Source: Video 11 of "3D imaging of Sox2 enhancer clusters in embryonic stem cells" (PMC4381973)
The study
The authors image single molecules of the transcription factor Sox2 in living mouse embryonic stem (ES) cells, to learn where it binds in the nucleus and how it searches for its DNA targets.

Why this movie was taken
It is example raw data for tracking Sox2 relative to heterochromatin. The untreated D3 ES cells stably express HaloTag-Sox2 and GFP-HP1. Upper panel: GFP-HP1, the marker used to map heterochromatin (100 ms exposure). Lower panel: HaloTag-Sox2 labelled with the dye JF549, at a labelling level chosen so that single molecules can be detected (561 nm laser, 10 ms exposure). Imaging is 2D wide-field with a 100x objective. The printed clock runs from 0 to 79800 ms; the text gives 100 Hz for the fast channel, and how the clock relates to this rate is unclear. Whether the upper panel is a repeated still is not stated. The scale bar length is not given for the movie (2 µm in the related figure).

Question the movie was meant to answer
How do Sox2 molecules move and bind inside heterochromatin regions, compared with the nucleus as a whole?

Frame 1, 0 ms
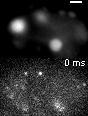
This mouse ES cell nucleus packs its pericentromeric satellite DNA into chromocenters, where HP1 recognises methylated histone H3 (H3K9me3). How far HP1 itself compacts this DNA is contested: in mouse fibroblasts the foci stay compact without it (PMC7163299), and in living ES cells constitutive heterochromatin looks less densely packed at the nanometre scale than bulk chromatin (PMC10267699). GFP-HP1 marks two strong round chromocenters, with dimmer foci probably lying above or below the focal plane, and a faint nucleoplasmic haze. Sox2, a pluripotency factor, binds short DNA motifs through its HMG box. From other work on DNA-binding proteins in mammalian nuclei, the search alternates 3D diffusion with transient contacts at nonspecific sites and longer stays at specific ones (PMC4507003). The experiment asks whether heterochromatin changes that search, by excluding Sox2, slowing it or trapping it.

At the start, a few HaloTag-Sox2 molecules stand out as compact spots, so they moved little during the 10 ms exposure and may be DNA-bound; a freely diffusing molecule would smear into the background. One frame cannot establish binding or its duration. If the panels are registered, the brightest spot falls on a dimmer HP1 focus, while its neighbour lies between that focus and a bright chromocenter. A grainy patch of Sox2 signal overlaps the edge of the other bright chromocenter, which could be several mobile or out-of-focus molecules. Sox2 therefore does not appear strictly excluded from heterochromatin, though wide-field depth makes the overlap tentative.

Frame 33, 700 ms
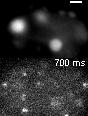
Some Sox2 molecules stay put while others keep moving, consistent with a search that alternates between holding on chromatin and diffusing. The molecule between the dim HP1 focus and a bright chromocenter holds nearly the same position from 0 to 700 ms, as does one at the far edge of the nucleus, so both are probably DNA-bound. The molecule over the dim focus also stays in place, but weakens, partly recovers, then nearly vanishes by 700 ms. It may have dissociated, bleached or left focus. Another sharp spot settles by 420 ms in HP1-poor nucleoplasm and remains.

Sox2 behaves differently at one bright chromocenter: its grainy signal changes shape throughout and is now a haze over the HP1 domain. This strengthens the idea that mobile molecules enter or pass above or below it, perhaps lingering through brief contacts; out-of-focus Sox2 could look similar. The other bright chromocenter shows no comparable haze now. The HP1 panel is one repeated still, so it maps the domains but cannot report any change in HP1.

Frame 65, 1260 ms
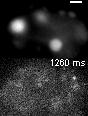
Sox2's visible population turns over within half a second, as a search made of short stays would produce, although JF549 bleaching or leaving focus could also end a track. The molecule between the dim HP1 focus and the bright chromocenter is still sharp at 840 ms, faint at 980 ms and then lost; the one at the far edge fades more gradually. A new molecule holds position from 840 to 1260 ms beside a small peripheral HP1 focus, so it is probably chromatin-bound. Another appears near the dim focus at 1120 ms and is barely visible by 1260 ms.

The grainy signal over one bright chromocenter outlasts most of these spots without resolving into a steady one, favouring many mobile Sox2 molecules passing through or near compact chromatin over one long-bound molecule. Weaker grainy signal also overlaps the other bright chromocenter at 840 and 1260 ms, so the earlier contrast between the two was too strong.

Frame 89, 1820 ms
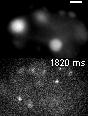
Sox2 continues to turn over between apparent chromatin stays, inside and outside HP1-rich regions. The molecule beside the small peripheral HP1 focus holds through 1400 ms and is gone by 1540 ms, so its visible stay was at least about half a second before it unbound, bleached or left focus. Near the neighbouring peripheral HP1 focus, a molecule seen at 1680 ms is in the same place and sharper at 1820 ms, suggesting binding. A bright new molecule appears in HP1-poor nucleoplasm, and another lies over the faint HP1 focus beside the largest chromocenter, where diffuse signal preceded it. Sox2 may have slowed or bound there, or moved into focus.

Over the compact round chromocenter, Sox2 signal strengthens at 1400–1540 ms, then fades without leaving a stable spot. Similar patches form elsewhere, and one 1820 ms spot is ring-like, as a defocused molecule would be. My earlier preference for many mobile molecules was therefore too strong: one or a few molecules outside the focal plane could explain the haze.

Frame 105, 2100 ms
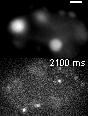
Sox2 continues to make mostly brief stops, and only one visible molecule clearly holds its place through this interval. That molecule, beside the neighbouring peripheral HP1 focus, has kept its position since 1680 ms and is now fading, so it stayed about 420 ms, probably on chromatin. In contrast, the molecule over the faint HP1 focus beside the largest chromocenter is gone by 1960 ms: it shows no lasting trapping there, although bleaching or leaving focus could also have ended it.

In HP1-poor nucleoplasm, a sharp molecule disappears at 1960 ms, and another appears a short distance away at 2100 ms. Near the nuclear edge, successive spots at 1960 and 2100 ms are offset by about a quarter of the compact chromocenter's width. Either pair could be one molecule hopping between sites or two different molecules; a freely diffusing Sox2 could travel farther than this in 140 ms. Over both bright chromocenters, Sox2 remains weak and diffuse, with no sharp, stable spot.

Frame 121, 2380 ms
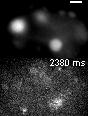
Sox2 signal rises sharply over one compact heterochromatin domain: the haze over the round chromocenter strengthens at 2240 ms, then becomes a bright, speckled patch roughly filling its HP1 footprint by 2380 ms. Defocus spreads one molecule's light without adding to it, yet this patch holds about five times the signal of a sharp spot, so several Sox2 molecules are again more likely than one. They may be moving within the domain with brief contacts, or lie above or below it; without a steady spot, long binding is not shown. The largest chromocenter shows no similar rise.

Elsewhere, Sox2 makes both short and longer stays. The nuclear-edge molecule holds its place from 2100 to 2380 ms. The molecule beside the peripheral HP1 focus, present since 1680 ms, recovers from its dip at 2100 ms and still holds at 2380 ms, about 700 ms in all, so it is probably chromatin-bound. A different molecule appears below the neighbouring peripheral focus at 2100 ms, is clear at 2240 ms and dims by 2380 ms. The sharp molecule in HP1-poor nucleoplasm is gone by 2240 ms.

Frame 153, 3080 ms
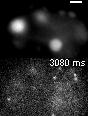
Sox2 makes only brief stops at the compact heterochromatin, while holding longer elsewhere. The patch over the round chromocenter weakens, then a sharp Sox2 molecule appears just outside its edge at 2520 ms and two appear along another part of its rim at 2660 ms. All three are gone by the next sampled time, leaving a haze that fades and returns. The paired spots show that at least two molecules can slow there at once, supporting several molecules behind the earlier patch, although these may be new arrivals. Brief contacts at the domain's surface would fit, as would bleaching or loss of focus.

In contrast, the Sox2 molecule beside the peripheral HP1 focus stays to 3080 ms, about 1.4 s since it appeared at 1680 ms. The one below the neighbouring focus, in HP1-poor nucleoplasm, recovers from its dip at 2380 ms and also holds, about 1 s since 2100 ms, gaining a close neighbour by 3080 ms. A third holds its place in HP1-poor nucleoplasm from 2940 ms. All three are probably chromatin-bound. The earlier nuclear-edge molecule fades at 2520 ms and is then lost.

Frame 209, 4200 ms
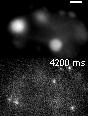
Sox2 makes its longest visible stays at the nuclear periphery, by the small HP1 foci. The faint molecule there is still in place at 4200 ms, about 2.5 s in all, and a second holds position beside the neighbouring focus from 3220 ms. Both are probably bound to specific sites, although an unseen replacement at the same site is possible. If the panels are registered, the first lies on the flank of its focus, so my earlier contrast between heterochromatin and "elsewhere" was too simple.

Other stays end. Of the close pair farther along the edge, one molecule is lost by 3360 ms and the other by 3640 ms. The nucleoplasmic molecule lasts to 3640 ms, about 700 ms, and a different position nearby is occupied at 4200 ms.

At the round chromocenter, Sox2 haze weakens after 3220 ms, and a spot inside its rim at 3920 ms is gone by 4200 ms, again suggesting brief contact. Over the faint focus beside the largest chromocenter, a diffuse patch at 3920 ms gives way to a sharper spot, perhaps a molecule slowing or entering focus.

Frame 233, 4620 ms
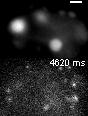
Sox2 makes brief visits around compact heterochromatin while two molecules hold at the nuclear periphery. Those by the small HP1 foci remain in place, extending their apparent stays to about 2.9 and 1.4 s. The second is momentarily brighter at 4200 ms and then returns to its usual strength, while its neighbour stays steady, so this is a local fluctuation, such as movement in depth, and not a shift of the whole nucleus or a lasting loss of dye.

Over the faint focus beside the largest chromocenter, the sharper Sox2 signal turns grainy at 4340 ms and is gone by 4480 ms, giving no sign of lasting trapping. A fainter molecule just beside this focus roughly holds its place throughout, so it may be bound.

Sox2 haze rises over the round chromocenter at 4480 ms, but is brightest just outside its rim and spreads into HP1-poor nucleoplasm. It largely fades by 4620 ms, leaving a patch outside the rim, so this burst is not confined to heterochromatin. New molecules appear in the nucleoplasm at 4620 ms, one with a smear beside it that could reflect motion; their stays cannot yet be judged.

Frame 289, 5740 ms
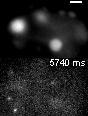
Sox2's two long stays by the peripheral HP1 foci end. The molecule beside one focus is last seen at 5180 ms (about 2 s in all), and the one on the flank of the other at 5600 ms (about 3.9 s), through unbinding, bleaching or loss of focus. A new spot at 5460 ms on another side of the first of these foci stays to 5600 ms and is gone by 5740 ms, so it could be a rebinding or a different molecule.

The molecule just beside the faint focus near the largest chromocenter persists in place to 5740 ms, about 1.5 s, strengthening the case for binding. Another below that focus holds from 5600 ms. Of the nucleoplasmic molecules new at 4620 ms, one is lost by 4760 ms; the smeared one becomes a grainy patch that lingers to 5180 ms.

Over both bright chromocenters, Sox2 haze rises and falls without a sharp spot inside, again fitting brief contacts or out-of-focus molecules rather than visible trapping.

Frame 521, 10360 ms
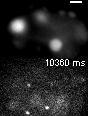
Sox2 visits HP1-rich regions repeatedly, mostly briefly, but holds longest around the broad, dim HP1 region at the nuclear edge. Both molecules near the faint HP1 focus at 5740 ms are gone by 6580 ms. Sharp spots then occupy three different positions on or around that focus at 6580, 7280 and 8120 ms, suggesting successive contacts by one or several molecules rather than one fixed stay.

Three stays follow one another near the broad, dim region. One molecule over it holds from 6440 to 7280 ms. Two more appear at 8960 ms: one below it lasts to 10080 ms (about 1.1 s), and one at the adjacent nuclear edge still holds at 10360 ms (about 1.4 s). A further molecule just outside the largest chromocenter holds from 9660 to 10360 ms, while its neighbour on the rim is lost. All keep their place in nearly every image, so binding is probable for each.

At the round chromocenter, a weak spot within its footprint at 6580 ms does not persist. By 10360 ms its haze strengthens, but so does haze in HP1-poor nucleoplasm, and a sharp molecule sits just outside the rim. This rise is therefore not specific to heterochromatin.

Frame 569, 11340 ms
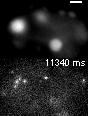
Several Sox2 molecules now appear within compact heterochromatin at once, the clearest sign so far that it admits them. Over the largest chromocenter, Sox2 haze at 10920–11200 ms gives way by 11340 ms to three or four compact spots inside its HP1 footprint, one of them near the rim. Molecules may be slowing there together or coming into focus; speckle from one moving molecule is less likely given the spread. One sample cannot show binding.

At the round chromocenter, sharp Sox2 spots occupy different rim positions from 10920 to 11200 ms, leaving only haze by 11340 ms, again fitting brief surface contacts.

Sox2 holds longer at the nuclear edge beside the broad, dim HP1 region, where a spot has kept its place since 8960 ms, about 2.4 s, strengthening the case for binding. A faint molecule in HP1-poor nucleoplasm also roughly holds from 10500 to 11060 ms. The one just outside the largest chromocenter is last seen at 10500 ms, after about 840 ms.

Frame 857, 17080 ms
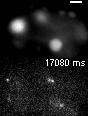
Sox2 enters compact heterochromatin without visibly being trapped there. The molecules seen together inside the largest chromocenter at 11340 ms are already gone by 11480 ms, leaving a spot just outside its rim, so unless they bleached or left focus, none stayed more than about a quarter of a second.

At the round chromocenter, faint haze over the HP1 footprint is present in every sample, yet it stands about as far above its surroundings as at the start while the diffuse nuclear signal has fallen by over a third. This steady part is therefore probably a background tied to the domain, such as GFP-HP1 leakage, and not exchanging Sox2. Only changes on top of it report Sox2: a stronger haze at 16100 ms, a bright patch just outside the rim at 15120 ms and a spot at the rim by 17080 ms.

The nuclear-edge molecule beside the broad, dim HP1 region is last seen at 12180 ms, after about 3.2 s. Toward the nuclear edge beside the largest chromocenter, another holds from 15960 to 17080 ms, and a faint one beside the faint HP1 focus roughly holds from 16100 to 17080 ms, so both may be bound. A new close pair lies on the flank of the dim focus.

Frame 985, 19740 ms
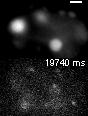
Sox2 makes its clearest stays outside compact heterochromatin. The faint haze over the round chromocenter remains in every sample but hardly exceeds the steady domain background, except for a modest rise at 18760 ms, so it gives little evidence of Sox2 entry in this interval.

Beside the largest chromocenter, toward the nuclear edge, the Sox2 molecule seen at 17080 ms keeps its place to 17920 ms, about 2 s since 15960 ms. A second holds a little closer to the chromocenter from 17780 ms to about 19040 ms and, after a gap, a spot is back at that position at 19320–19600 ms. Both were probably bound; the return could be a rebinding, a dim spell or a different molecule.

In HP1-poor nucleoplasm, the close pair is gone by 17500 ms. A broad, speckled patch elsewhere sharpens nearly in place from 17920 to 18340 ms, as if Sox2 slowed or came into focus, then is lost. It is as bright as the bursts seen over the chromocenters, so such bursts are not peculiar to heterochromatin. Near the faint HP1 focus, a bright molecule with a diffuse trail at 19320 ms is followed by a grainy patch nearby, which could be its movement or different molecules.

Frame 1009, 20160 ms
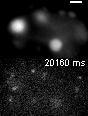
Sox2 again samples many positions briefly, but one molecule settles beside heterochromatin. On the flank of the dim HP1 focus, toward the nuclear edge, a grainy Sox2 signal at 19740 ms is followed nearby by a sharp spot that holds from 19880 to 20160 ms. The molecule may have slowed onto chromatin or moved into focus; about 280 ms in place makes binding plausible. Within that focus, Sox2 signals at 19880 and 20160 ms lie apart and neither persists, fitting passing contacts.

Bright molecules near the faint HP1 focus and just outside the round chromocenter's rim both vanish by 20020 ms through unbinding, bleaching or loss of focus. The round chromocenter keeps only its weak, steady haze throughout, no stronger than the domain background, so it shows no new Sox2 entry. The largest chromocenter brightens a little from 19880 to 20160 ms, with a compact signal inside its rim only in the last sample, which fits a molecule entering or coming into focus there.

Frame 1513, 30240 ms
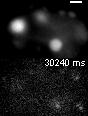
Sox2 stops clearly inside both bright chromocenters. At 23800 ms a burst spreads over the round chromocenter, and by 23940 ms a bright, sharp molecule stands near its centre; at 24080 ms a similar spot lies about a sixth of the domain's width away, and by 24220 ms it is gone. In the same moments a molecule inside the largest chromocenter keeps its place from 23800 to 24220 ms, about 420 ms, the best evidence so far for brief binding inside compact heterochromatin, although a molecule directly above or below would look the same.

Stays outside are longer. One molecule at the nuclear edge holds from 20160 to about 21700 ms, and another, between the largest chromocenter and the nuclear edge, from 24220 to 25760 ms, each about 1.5 s. The molecule flanking the dim HP1 focus is last clear at 20300 ms.

The weak haze over both chromocenters is steady while the diffuse nuclear signal is now about half its starting level, again marking it as background. At 26880 ms an elongated patch reaches from HP1-poor nucleoplasm toward the round domain, perhaps from several mobile molecules. Few sharp spots are visible at 28560 ms, but new ones appear by 30240 ms, so bleaching has not exhausted labelled Sox2.

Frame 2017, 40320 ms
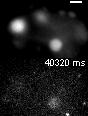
Sox2 visits compact heterochromatin in bursts while holding for seconds outside it. Over the round chromocenter, signal surges from 39760 ms and is strong and grainy at 40320 ms; the largest shows milder rises at 35280 and 38640 ms. These changes fit fluctuating numbers of mobile Sox2 molecules, perhaps including some above or below the domains. The weak haze present between surges does not bleach with the rest and is probably background, such as GFP leakage. At 33600 ms a broad patch is brightest just beyond the round chromocenter's rim and spreads into HP1-poor nucleoplasm, so bursts are not confined to HP1-rich chromatin.

Below the peripheral HP1 foci, one position is occupied from 29960 to 33320 ms with only momentary dips, about 3.4 s, by one bound molecule or by replacements at a favoured site. Just outside the largest chromocenter, toward the nuclear edge, a bright molecule keeps its place from 32480 to 34580 ms (about 2.1 s), and one beside the faint HP1 focus from 34020 to 35420 ms (about 1.4 s). All were probably bound. Other bright nucleoplasmic molecules occupy different places.

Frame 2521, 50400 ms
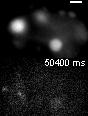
Sox2 can stop sharply within compact heterochromatin, though only briefly. At 42000 ms, a bright molecule sits inside the round chromocenter's HP1 footprint near its rim, absent 140 ms before and after. Another compact spot lies inside the largest chromocenter at 41720 and 42000 ms. Both are then lost through unbinding, bleaching or loss of focus. By 45360 ms only the steady, HP1-shaped background overlies both chromocenters.

Longer stays lie outside. Between the largest chromocenter and the nuclear edge, a dim molecule keeps its place from 45500 to about 48580 ms (about 3 s, with weak spells), and a sharper one at the far nuclear edge holds from 49000 to 50680 ms. One below the broad, dim HP1 region stays from 42280 to 43400 ms. Each was probably chromatin-bound, although one could have replaced another at the same site.

The other flank of the largest chromocenter is visited again: a sharp spot just outside its rim at 47040 ms is absent at 48720 ms, then a grainy one appears slightly offset by 50400 ms, favouring repeated arrivals there over one fixed stay.

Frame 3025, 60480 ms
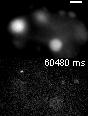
One Sox2 molecule makes the longest continuous stay so far in this movie's wider sampling, beside heterochromatin. Between the rim of the largest chromocenter and the nuclear edge, it appears at 56980 ms, with a dimmer neighbour until 57960 ms, and is present in every image to 60480 ms, about 3.5 s. Its position barely wanders, as chromatin would, so it is very probably bound; a replacement would have to arrive at the same place within one 140 ms step.

Other Sox2 stops are shorter. In HP1-poor nucleoplasm below the peripheral foci, a molecule holds from 51520 to 52920 ms, about 1.4 s. A very bright one beside the largest chromocenter lasts only from 58660 to 58940 ms, and a grainy nucleoplasmic patch is seen at 57120 ms.

Over the round chromocenter only the steady background haze is seen, with no steady spot inside. The largest brightens slightly at 57120 ms, which may be mobile Sox2 within, above or below it.

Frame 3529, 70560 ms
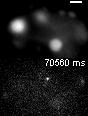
Sox2's long stay between the largest chromocenter and the nuclear edge ends after 61740 ms, about 4.8 s in all, by an abrupt loss that fits unbinding, bleaching or leaving focus. A fainter Sox2 molecule in HP1-poor nucleoplasm, below the peripheral foci, holds its place from 60060 to about 61880 ms, a further probable stay of about 1.8 s.

Sox2 also holds at compact heterochromatin. A spot just inside the edge of the largest chromocenter at 63840 ms keeps its place to 64400 ms, about 560 ms, longer than the 420 ms interior stay seen earlier, so brief binding at the domain's margin is likely. A spot on another part of its rim at 67200 ms, and at 68880 ms one speck within the haze over the round chromocenter with another just outside its rim, are weaker hints. The round domain's haze persists as steady background, with diffuse signal spreading in the nucleoplasm at 65520 ms.

A bright Sox2 molecule in HP1-poor nucleoplasm at 67200 ms is gone within 140 ms, whereas one on the dim focus's inner flank appears at 70280 ms and still holds at 70560 ms.

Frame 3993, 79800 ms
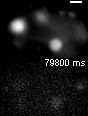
Sox2 makes two long stays while continuing to visit compact heterochromatin briefly. The molecule on the dim HP1 focus's inner flank holds from 70280 ms to about 73080 ms, about 2.8 s, and is gone by 73640 ms. Another, at the lower edge of the broad, dim HP1 region, is present from 72800 to 75740 ms, about 2.9 s, and a spot returns there at 76440–76860 ms. Both were probably bound; the return could be rebinding or a replacement.

Over the round chromocenter, Sox2 surges at 73360–73500 ms to about twice the usual excess, then falls back by 73640 ms to the steady background that lasts to 79800 ms. Sox2 occupies different positions on or outside the largest chromocenter's rim from 73640 to 76720 ms, then stands out inside it at 78260 ms in a single image.

Overall, Sox2 appears able to enter compact heterochromatin and stop there for up to about half a second, with all its multi-second stays elsewhere, some beside chromocenters or at dimmer HP1 regions. Out-of-focus signal, the HP1-shaped background and a static HP1 map keep this tentative; one nucleus cannot give binding rates.

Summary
In this mouse ES cell nucleus, HP1 marks two bright chromocenters and several dimmer foci. Sox2 alternates between mobile states and stops sharp enough to resolve as single molecules. From other work, DNA-binding proteins search mammalian nuclei by 3D diffusion interspersed with transient contacts (PMC4507003).

Most stops were brief. The longest stays were between the largest chromocenter and the nuclear edge (56980–61740 ms, about 4.8 s), on the flank of a peripheral HP1 focus (1680–5600 ms, 3.9 s), at the nuclear edge (8960–12180 ms), by the broad, dim HP1 region (72800–75740 ms) and on the dim focus's flank (70280–73080 ms).

Over the round chromocenter, Sox2 surged at 2380, 10920, 23800, about 40460 and 73500 ms. Between surges, both chromocenters kept a faint haze that stayed nearly constant while the diffuse nuclear signal fell by about two thirds; this is probably non-bleaching background, such as GFP leakage, and not a Sox2 pool. New molecules still appeared late. The HP1 panel is a repeated still. Durations rely on the printed clock, which advances 20 ms per frame; at the stated 100 Hz they would halve.

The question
The movie answers this partly. Sox2 appears able to enter compact heterochromatin: a patch worth several molecules fills the round domain at 2380 ms, spots lie inside the largest at 11340 ms, and a bright molecule stands near the centre of the round one at 23940–24080 ms. Interior stops were short, the longest about 420 ms (23800–24220 ms) and, at the domain's margin, 560 ms (63840–64400 ms). No stay longer than this lay inside, against about forty outside, but the chromocenters cover under a tenth of the nucleus, so this could be chance. Sharp spots were about as frequent per area inside the domains, at their rims and in the nuclear interior. Neither exclusion nor trapping is therefore shown. Wide-field depth, bleaching and one nucleus prevent diffusion coefficients or residence times; tracking every frame across many cells would be needed.

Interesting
1. The steady haze is about twice as strong over the round chromocenter as over the largest, although the largest has stronger GFP-HP1. Simple leakage predicts the reverse, yet a labelled Sox2 pool should have faded with the nucleus. Focus differences or other domain-bound fluorescence could explain it. Confidence is high that it does not bleach, low on its source. Test with a GFP-HP1 line without JF549, and with HaloTag-Sox2 cells lacking GFP.

2. Bright, speckled bursts lasting a sample or two appear over both chromocenters, but equally bright ones occur in HP1-poor nucleoplasm (17920 and 45500 ms). Several Sox2 molecules may move together, as in transient clusters, or cross by chance. Confidence is low to moderate that the round domain receives more than its share. Test by imaging at full rate in thin sheets and comparing burst rates with simulated independent molecules.

3. Stays over a second gather toward the nuclear edge, including five of about 1.3–4.8 s between the largest chromocenter and the edge. They could mark favoured sites, constrained chromatin or better focus there. Confidence is moderate for binding, low for site preference. Test with DNA-binding-mutant Sox2, a long-exposure assay with histone H2B as bleaching control, and a lamina marker.

